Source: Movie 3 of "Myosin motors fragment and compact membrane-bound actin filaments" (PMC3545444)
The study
The authors build a cell-free 'minimal actin cortex', in which biotinylated rabbit muscle actin filaments are coupled through Neutravidin to biotinylated lipids in a glass-supported lipid bilayer. They add synthetic bipolar filaments of rabbit skeletal muscle myosin II (myofilaments, median length about 560 nm) and image by TIRF microscopy. ATP is held at a low, regenerated level (0.1-1 µM in the assay).

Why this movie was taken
It follows one membrane-bound actin filament closely, in a cortex of low actin density where filaments lie far apart, with myofilaments present (0.3 µM in the matching figure). It is a single greyscale panel. The bright signal is actin labelled with Alexa-488-phalloidin; myosin is not shown in this channel. Small bright objects beside the main filament are not identified by the paper. Frames were acquired every 400 ms, 1451 frames, 9.7 min in total; many successive frames in the file are duplicates. No clock or scale bar is visible in the frames supplied.

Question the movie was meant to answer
How do the shape, length and fluorescence intensity of a single membrane-bound actin filament behave over time in the presence of myofilaments?

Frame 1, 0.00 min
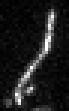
A single actin filament lies along a supported lipid bilayer, held by biotin-Neutravidin links to individual lipids. Because these lipids can diffuse, the anchors keep the filament in the plane without fixing it rigidly, and it can slide or bend against membrane drag. Bipolar myosin II myofilaments, unseen in this channel, carry motor heads at both ends that walk toward actin's barbed end. At the low ATP used here, heads wait longer for the ATP that releases them, so a myofilament should stay attached longer. Phalloidin both labels the actin and stabilises it against spontaneous disassembly, so length should be a useful readout of motor action. With neighbours far apart, the experiment asks what myofilaments do to one filament without a network to pull against.

At the start the filament is extended and apparently continuous, with a bend near mid-length and a gentler turn toward its lower end. Actin is stiff over micrometres, so the bend may have been trapped by the anchors when the filament landed, or myosin may already be loading it; one frame cannot decide. Its patchy brightness probably reflects uneven labelling and noise at this resolution. The short bright object near the lower end could be an actin fragment. Filament polarity is not visible.

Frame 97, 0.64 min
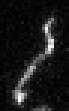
The filament has begun to buckle, which suggests that myosin is compressing it along its length. Its upper arm stayed nearly straight for over half a minute, then within about one second its tip drew inward by roughly 0.4 µm and the arm folded into a tight S, while the lower half barely moved. Phalloidin-stabilised actin is too stiff for thermal motion alone to bend it this sharply, so the likely cause is unseen myofilament heads pulling one stretch toward another that is held back by anchors or other heads. The suddenness suggests that load built up and the filament then snapped into a new shape. Its traced length changes by only a few per cent, so the folds account for nearly all of the lost end-to-end distance.

The mid-length bend softened before sharpening again, so the anchors do not rigidly fix it.

Earlier, the small neighbouring object touched the lower end, briefly separated, and merged with it from about 0.3 min, perhaps bridged by a myofilament. The brightening there therefore probably includes added actin and is not clear evidence of compaction.

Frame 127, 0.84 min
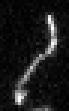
The buckled upper arm releases its tight S and relaxes into a single smooth bow, so the deformation is at least partly reversible. The S persisted with small changes for about ten seconds, then opened within roughly two seconds as the tip swung sideways. A free actin filament this short should straighten in well under a second, so something was holding the folds, probably myofilament heads or anchors under load. Their detachment or slippage would let stored bending energy drive the recoil; a fresh myosin pull on the tip could also do it.

The arm's traced length is similar before and after, which argues against severing in this interval. The end-to-end distance hardly grew at the final switch, and the remaining curve suggests that some constraint or load persists. The brighter tip may be steadier or doubled back, which cannot be told apart here.

The lower half again stayed in place, and its bright end only flickered in shape, with no clear compaction.

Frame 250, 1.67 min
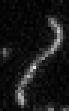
The upper arm bends further and then holds its hook shape, so the filament is probably under sustained load rather than relaxing after the recoil. Over about 25 seconds the tip leaned over and the bow bulged outward, while the mid-length bend smoothed. The shape then changed little. A free filament this short would straighten quickly, so anchors, attached myofilament heads or both must be holding the curve. A slow net pull by the heads would explain the deepening, but slippage at anchors is also possible. The traced length is essentially unchanged, so neither severing nor shortening is evident: so far myosin has probably reshaped this filament without breaking it.

The lower end loses its bright clump between 1.26 and 1.39 min, when a small object appears separately beside it; the end stays thinner and dimmer afterwards. Probably the fragment that joined earlier has detached, which supports added actin rather than compaction. Its release could reflect heads letting go, though myosin is not visible here.

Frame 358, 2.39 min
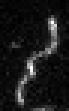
The filament is probably being buckled again, now nearer its middle. The hook changed only modestly until 2.35 min; then, within about a second, the upper arm straightened, leaving a sharp corner at its base, and a second kink formed just below mid-length. Both ends stay nearly in place, so bending has been redistributed between them. Such tight, local bends suggest point loads from unseen myofilament heads pulling against anchors or other heads, although anchor slippage could have helped the upper arm straighten. Traced length is roughly unchanged, and no break is visible. In other work, myosin forces buckle and eventually sever actin without any severing protein (PMC7948409), so these kinks are candidate weak points.

The kink is brighter, perhaps because actin is folded within the resolution limit, but a few seconds of it cannot establish compaction. A small, mobile object, probably an actin fragment, touches the middle of the filament from about 1.70 min, leaves, and rejoins lower down at about 1.97 min. The lower bend is brighter until about 2.17 min, and the object is separate again at 2.21 min. It therefore docks only transiently, and it is apart when the new kink forms.

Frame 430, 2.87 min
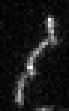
The filament remains under local load, and its bending concentrates into two sharp corners. The upper arm, straight at 2.39 min, bows back into a hook by about 2.5 min, keeps it with small changes until 2.77 min, then straightens by 2.79 min. By 2.87 min its base has sharpened into an angular kink closer to the tip, while the middle stretch straightens. Both ends barely move, so this is mostly bending passed between segments. Unseen myofilament heads detaching and regripping between anchors would probably produce such switching; anchors sliding in the fluid bilayer could contribute.

The lower kink stays in place for nearly half a minute and remains bright, which supports tightly folded or overlapping actin there rather than one-frame noise. Actin just below it is dimmer, and a faint spur of the upper arm projects past the new upper corner. Either site could be a tight fold or an early break, but no segments separate. Traced length is unchanged within measurement error, so severing or compaction is not established.

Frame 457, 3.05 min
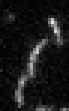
The filament has severed at its upper corner, most likely because myosin-driven compression bent the actin there beyond what it could bear. The arms still meet at 2.91 min, and the joint dims at 2.93 min. It flickers between dim and bright until 2.99 min, and by 3.03 min a clear gap has opened and stays open. The pieces therefore part within about six seconds. The spur noted at 2.87 min persists meanwhile, with the upper arm reaching past the end of the middle stretch. Two ends lying side by side would look like this, so the actin may have failed a little earlier and been held together by myosin heads.

The short upper fragment, about 1.3 µm long, is now nearly straight and pivots about its outer tip, swinging its new end away. That fits release of bending stress while anchors or myosin heads hold the tip. Phalloidin makes spontaneous disassembly unlikely, but light damage could have weakened the site.

The lower kink persists with less concentrated brightness, which weakens the case for compaction. The middle stretch projects slightly past the junction, so a tight fold or a second break with overlapping ends remains possible.

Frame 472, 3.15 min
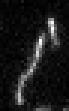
The longer fragment is unbending now that the break has freed its upper end, which supports the idea that compression between held points kept the filament folded. Over about six seconds its new end swings from pointing toward the short piece to lying alongside it, and the middle stretch straightens. This recoil is slow for free actin, so anchors dragged through the bilayer, or myofilament heads still attached, probably resist it.

The lower kink opens into a shallow bend by 3.09 min, sharpens again briefly at 3.11 min, then stays open. Its smooth, continuous actin at 3.13-3.15 min favours a tight fold over the second break considered earlier, although hidden damage or a short overlap cannot be excluded.

The short fragment keeps its outer tip in place while its new end drifts slightly back inward; the gap persists, with no sign of rejoining. Neither piece measurably shortens or brightens throughout, so severing has not yet led to visible disassembly or compaction.

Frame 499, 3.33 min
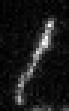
The two fragments come back into contact and align side by side, probably because a myofilament bridges them. The short fragment's outer tip stays nearly in place while its new end pivots inward over roughly seven seconds. By 3.31 min it touches the longer fragment, forming a Y, and within about two more seconds the two look like one line. This last zippering step is faster than the approach and suggests capture, although thermal swinging followed by sticking is possible.

The broken ends meet not tip to tip but with overlap, and the junction brightens where two actin filaments would lie together. This therefore looks like bundling rather than annealing, and the added brightness need not mean lost or compacted actin. Neither fragment has flipped, so their polarities should still match, which would limit strong sliding between them.

The lower end and its shallow bend barely change, so the longer fragment probably remains held there.

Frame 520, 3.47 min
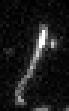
The joined fragments abruptly change shape at their outer end, so the short fragment is probably being pulled or swung about on its partner. For about four seconds the pair keeps nearly the same outline. Actin then dims just behind the tip at 3.43 min and the end segment bends sharply sideways at 3.45 min. By 3.47 min the bundle's upper end has drawn back and a compact spot lies beside the shaft. The outer tip had been held in place since the start, so whatever held it has given way.

The spot could be the end of the short fragment folded over, with a dim link below detection. It could also be a newly broken tip, or a fragment drifting in. It is separate in a single frame, so a second break is not established.

The overlap also becomes longer and brighter, so the short fragment has probably slid or folded farther along its partner, perhaps pulled by a bridging myofilament. Sliding would weaken my earlier expectation that matching polarity limits it. Brightness here still reads more simply as stacked actin than compaction. The lower part is largely unchanged, apart from a slight hook at its end.

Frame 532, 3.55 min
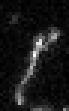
The two fragments are separating again at their upper ends, so their side-by-side contact is reversible. The spot beside the shaft is no longer separate about a second later, when the bundle's tip reaches out again along a new slant. That favours a folded tip with a dim link over a broken one, although a severed piece recaptured by a myofilament remains possible.

The extended tip then angles sideways over a narrowing, dim neck at 3.53 min. By 3.55 min the longer fragment's end stands apart from a faint side arm leading to the outer piece, making a fork. The short fragment has probably peeled or been pulled from its partner as some myosin heads let go while others still hold it near the base; the dim neck could instead be a fresh break.

The long bright overlap shrinks to small spots as the actin spreads out, which supports stacking or folding over compaction. The lower shaft stays in place, and only its end straightens slightly.

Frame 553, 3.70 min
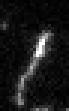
The short fragment folds back onto its partner and realigns with it, so the two seem to be linked by something that lets go and regrips, most simply unseen myofilament heads. The fork stays open at first, and the outer piece looks detached at 3.57 min. By 3.63 min, however, a side arm runs continuously from the shaft to the outer tip, so the fresh break I suggested for the dim neck is less likely, though recapture of a severed piece would look similar.

The arms then close into a small loop, collapse into a bright clump at 3.67 min, and extend into a short, thick bundle by 3.70 min. This closure takes about four seconds, and the outer tip is drawn slightly inward, as expected if heads pull the fragment along its partner against weak anchors. The strong brightness fits stacked actin, perhaps with a remaining fold; because the clump elongates again, lasting compaction is not shown. The lower shaft remains largely in place.

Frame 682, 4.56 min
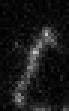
The two fragments stay bundled for about 17 seconds, with brief flares, then their upper ends begin to open and close again, so the link between them is still dynamic. The bundle is mostly straight and bright until 3.98 min, apart from a short side arm at 3.71 min and a clump at its end at 3.81 min. By 4.12-4.15 min a faint arm folds back from the outer tip, and by 4.42 min it lies almost against the shaft again. In the earlier fork the pieces joined near the base; now they seem hinged near the tip, so the holding point has probably moved, as walking or regripping myofilament heads could achieve. A hairpin in one filament would look similar.

By 4.56 min the outer piece splays sideways, with only a dim neck to the shaft. This could be a detaching fragment or a fresh break, but one frame cannot tell.

The bright overlap fades as the arms spread, again favouring stacking over compaction. The shaft also dims and blurs, so bleaching or focus may contribute, and actin loss is not shown. The lower end stays held while its bend eases, suggesting less compression there.

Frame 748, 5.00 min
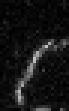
The short fragment is probably coming away from side-by-side contact, leaving it linked to its partner mainly near its inner end. It swings outward from the shaft's tip at about 4.61-4.65 min, hangs folded back again until about 4.78 min, and by 4.85 min points outward once more. This time an open gap lies between the shaft's tip and most of its length. Its inner end stays nearly in place, so myosin heads near the shaft's tip have probably let go while others still hold the inner end. The separate ends weaken the hairpin alternative, and the dim neck at 4.56 min need not have been a fresh break.

Faint actin signal still connects the pieces at 4.93-5.00 min as the short fragment turns and the shaft leans after it, which suggests a remaining bridge under load. The outer tip has moved far from its earlier position, so whatever held it there has slipped or released. Its end now reaches the field edge, and focus has sharpened, so neither shortening nor lost actin can be judged. The shaft's lower end remains held.

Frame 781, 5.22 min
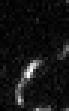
The longer fragment has let go of the short one, and its upper part has probably folded back on itself. A faint arc of actin still joins the pieces at 5.03 min and thins to a dim gap by 5.07 min. About two seconds later the gap is wide, mainly because the shaft's tip has drawn back; the short fragment's inner end stays near the field edge. Release of a loaded bridge would explain the sudden retreat, with unseen myofilament heads perhaps pulling the freed end along the shaft.

The shaft is now about a quarter to a third shorter, while its upper half is thicker and brighter and stays so for about seven seconds. The bright stretch roughly matches the lost length, so the actin appears stacked rather than lost. This is the clearest case yet for compaction of one fragment, although a severed tip captured alongside would look the same. The lower end remains held, and the small object beside it comes and goes without joining.

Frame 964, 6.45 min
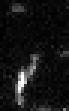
The longer fragment now looks like two pieces held side by side, with one probably being slid along the other by unseen myofilament heads. The bright upper stretch stays bundled until about 5.7 min. By 5.84 min it has opened into a fork with two free upper ends and a shared base. A single hairpin folded at the tip should not open this way, so I now favour the severed, captured tip over the self-folding I preferred at 5.22 min, although a more complex zigzag fold remains possible.

The outer arm's tip then stays nearly in place, while the inner arm's tip creeps toward the held lower end from about 6.04 min. It drops about 0.4 µm within roughly a second at 6.16-6.18 min and remains there. The bright overlap shifts with it and lengthens, as expected for sliding of bundled actin. So sudden a drop suggests that a grip slipped or that the inner arm swung or folded down, as well as steady walking.

The outer arm joins through a dimmer neck, a possible bend or weak point, but no lasting gap is visible. Brightness therefore again reads as stacked filaments rather than compaction within one.

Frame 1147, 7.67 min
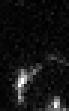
The bundle has settled into a long-lived bent shape, with the two actin pieces still coupled and no further severing. Between 6.45 and 6.65 min the outer arm swings away from the shaft, then keeps nearly the same angle for most of a minute, so its base probably acts as a hinge while myofilament heads or anchors hold the arm out. The arm stays connected through its dim neck, which weakens the idea that a break there was imminent.

The bright overlap and the held lower end stay in place, so the sliding seen earlier has largely stalled, perhaps because the heads now work against anchors or one another. By 7.67 min the arm looks slightly shorter and steeper and the bright core more compact; further overlap could explain this, but one blurred frame does not establish shortening.

The short filament hovering at the field edge is most likely the fragment lost at about 5.07 min, because its signal there is nearly continuous. It moves closer and lines up end to end with the outer arm from about 7.44 to 7.58 min, so that the two form one faint arc, and by 7.60 min they are apart. A myofilament may have bridged the ends for those eight to ten seconds, but a chance meeting would look the same. Another small, bright object, probably actin, tumbles past without joining.

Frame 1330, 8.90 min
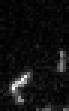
The actin pieces close back into one compact, bent bundle, so the stall I described was temporary. The fork is still open at 7.87-8.08 min. By 8.29 min the inner arm leans toward the outer arm, whose reach hardly changes until 8.44 min. Within about a second, by 8.46 min, both collapse into a thick, bright rod that persists to 8.90 min. The assembly's outline shortens by about a third in that step while its summed fluorescence does not fall, so the actin is stacked rather than lost. Unseen myofilament heads probably gripped both arms and drew the outer one along its partner, although folding of that arm would look similar.

The lower end stays near its old place while the rod tilts further, making a sharp corner above a dimmer, probably single-filament stretch. Around 8.1-8.2 min this link nearly vanishes and the lower stub fades with it, then both recover, so the stub probably lifted briefly from the thin illuminated layer. The link weakens again near 8.8 min, but faint signal spans it at 8.90 min, so severing is not shown. This looks like lasting compaction of the assembly, but not necessarily within one filament.

The short fragment from the first break swivels nearby without being recaptured.

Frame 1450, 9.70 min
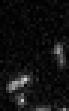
The lower stub has probably severed from the compact bundle, at the sharp corner flagged earlier as a weak point. Actin there is dim at 9.03 min, and faint signal bridges it at 9.27-9.30 min. Later the joint is mostly about as dark as the open gap after the first break, although faint signal returns briefly near 9.49 min. The stub keeps its place, so whatever held the lower end still holds it, while the rod tilts slightly flatter. Kinking before separation matches the first break and fits bending failure under unseen myofilament load, although a link too dim to detect, or detachment of a piece held only by myosin heads, remains possible.

The rod keeps roughly the same length and does not reopen, so its compaction has lasted over a minute. It dims in the last two frames, perhaps through focus or bleaching; lost actin is not shown. Over the movie, one filament was buckled, broken and stacked into short pieces, with brightness following overlap. Progressive shortening from an end was not evident. The short fragment from the first break keeps swivelling beside the bundle, not recaptured.

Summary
Myofilament heads pull on actin that diffusible lipid anchors restrain only weakly, so opposing pulls or drag can compress a filament until it bends and breaks. Myosin is unseen here, so its role is inferred. The filament starts extended, about 5.7 µm long, buckles into an S within about a second at 0.64 min, partly recoils by 0.84 min, then shifts its bends among hooks and corners until 2.87 min. It parts at its sharp upper corner around 2.93-3.03 min. The fragments come together, overlap brightly by 3.47 min, fork and realign, then separate at about 5.07 min. The longer fragment then appears shorter and brighter (5.22 min), but opens into two arms by 5.84 min, so it was probably two pieces or a complex fold. The short fragment probably stays nearby and touches the outer arm end to end at about 7.44-7.58 min. The arms collapse into a compact rod at 8.46 min. The lower stub probably separates between about 9.3 and 9.6 min, leaving short pieces at 9.70 min. The lower end stays nearly in place throughout, so something holds it there.

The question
The movie answers partly. Shape is answered clearly: the filament bends sharply and repeatedly, often reversibly, and often in steps of about a second. Traced length stays near 5.7 µm through all the bending before the first break. It then falls stepwise: by breakage near 3.0 min and probably in the last half minute, and by folding or overlap at 5.09 and 8.46 min. Steady shortening from one end is not evident. Local intensity rises as the outline shortens (3.47, 5.22, 8.46 min) and falls when the arms open. At 5.09 and 8.46 min the outline loses about a third while summed fluorescence stays similar, so the actin is stacked rather than lost. The rod lasts over a minute but dims late. Compaction within one filament is not settled here. In a companion movie a single labelled myofilament moves along actin while actin signal around it rises about threefold, so motors can gather actin in this assay. Without visible myosin or a myosin-free control, the cause in this movie is inferred.

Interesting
1. Actin breaks where it was already kinked: the corner at 2.87 min fails within ten seconds, and the late corner probably fails too. Bending may select the break site. Fairly sure for the first; light damage could contribute. Test: measure curvature before many breaks, varying light dose and omitting myosin.

2. Actin pieces repeatedly bundle and reopen (3.33-3.70 and 5.84-8.46 min). In other work myosin II filaments act as both motors and crosslinkers (PMC7175421), and may do so here. Moderately sure of reversible association, less of the mechanism, since folds can look similar. Test: two-colour imaging of myosin and actin across ATP levels, with differently labelled filaments to distinguish bundling from folding.

3. The lower end stays held while the upper part folds toward it. This could reflect a strong anchor, or filament polarity directing where heads gather and stall. This is a guess from one filament. Test: mark barbed ends, vary biotin density, and track myofilaments.

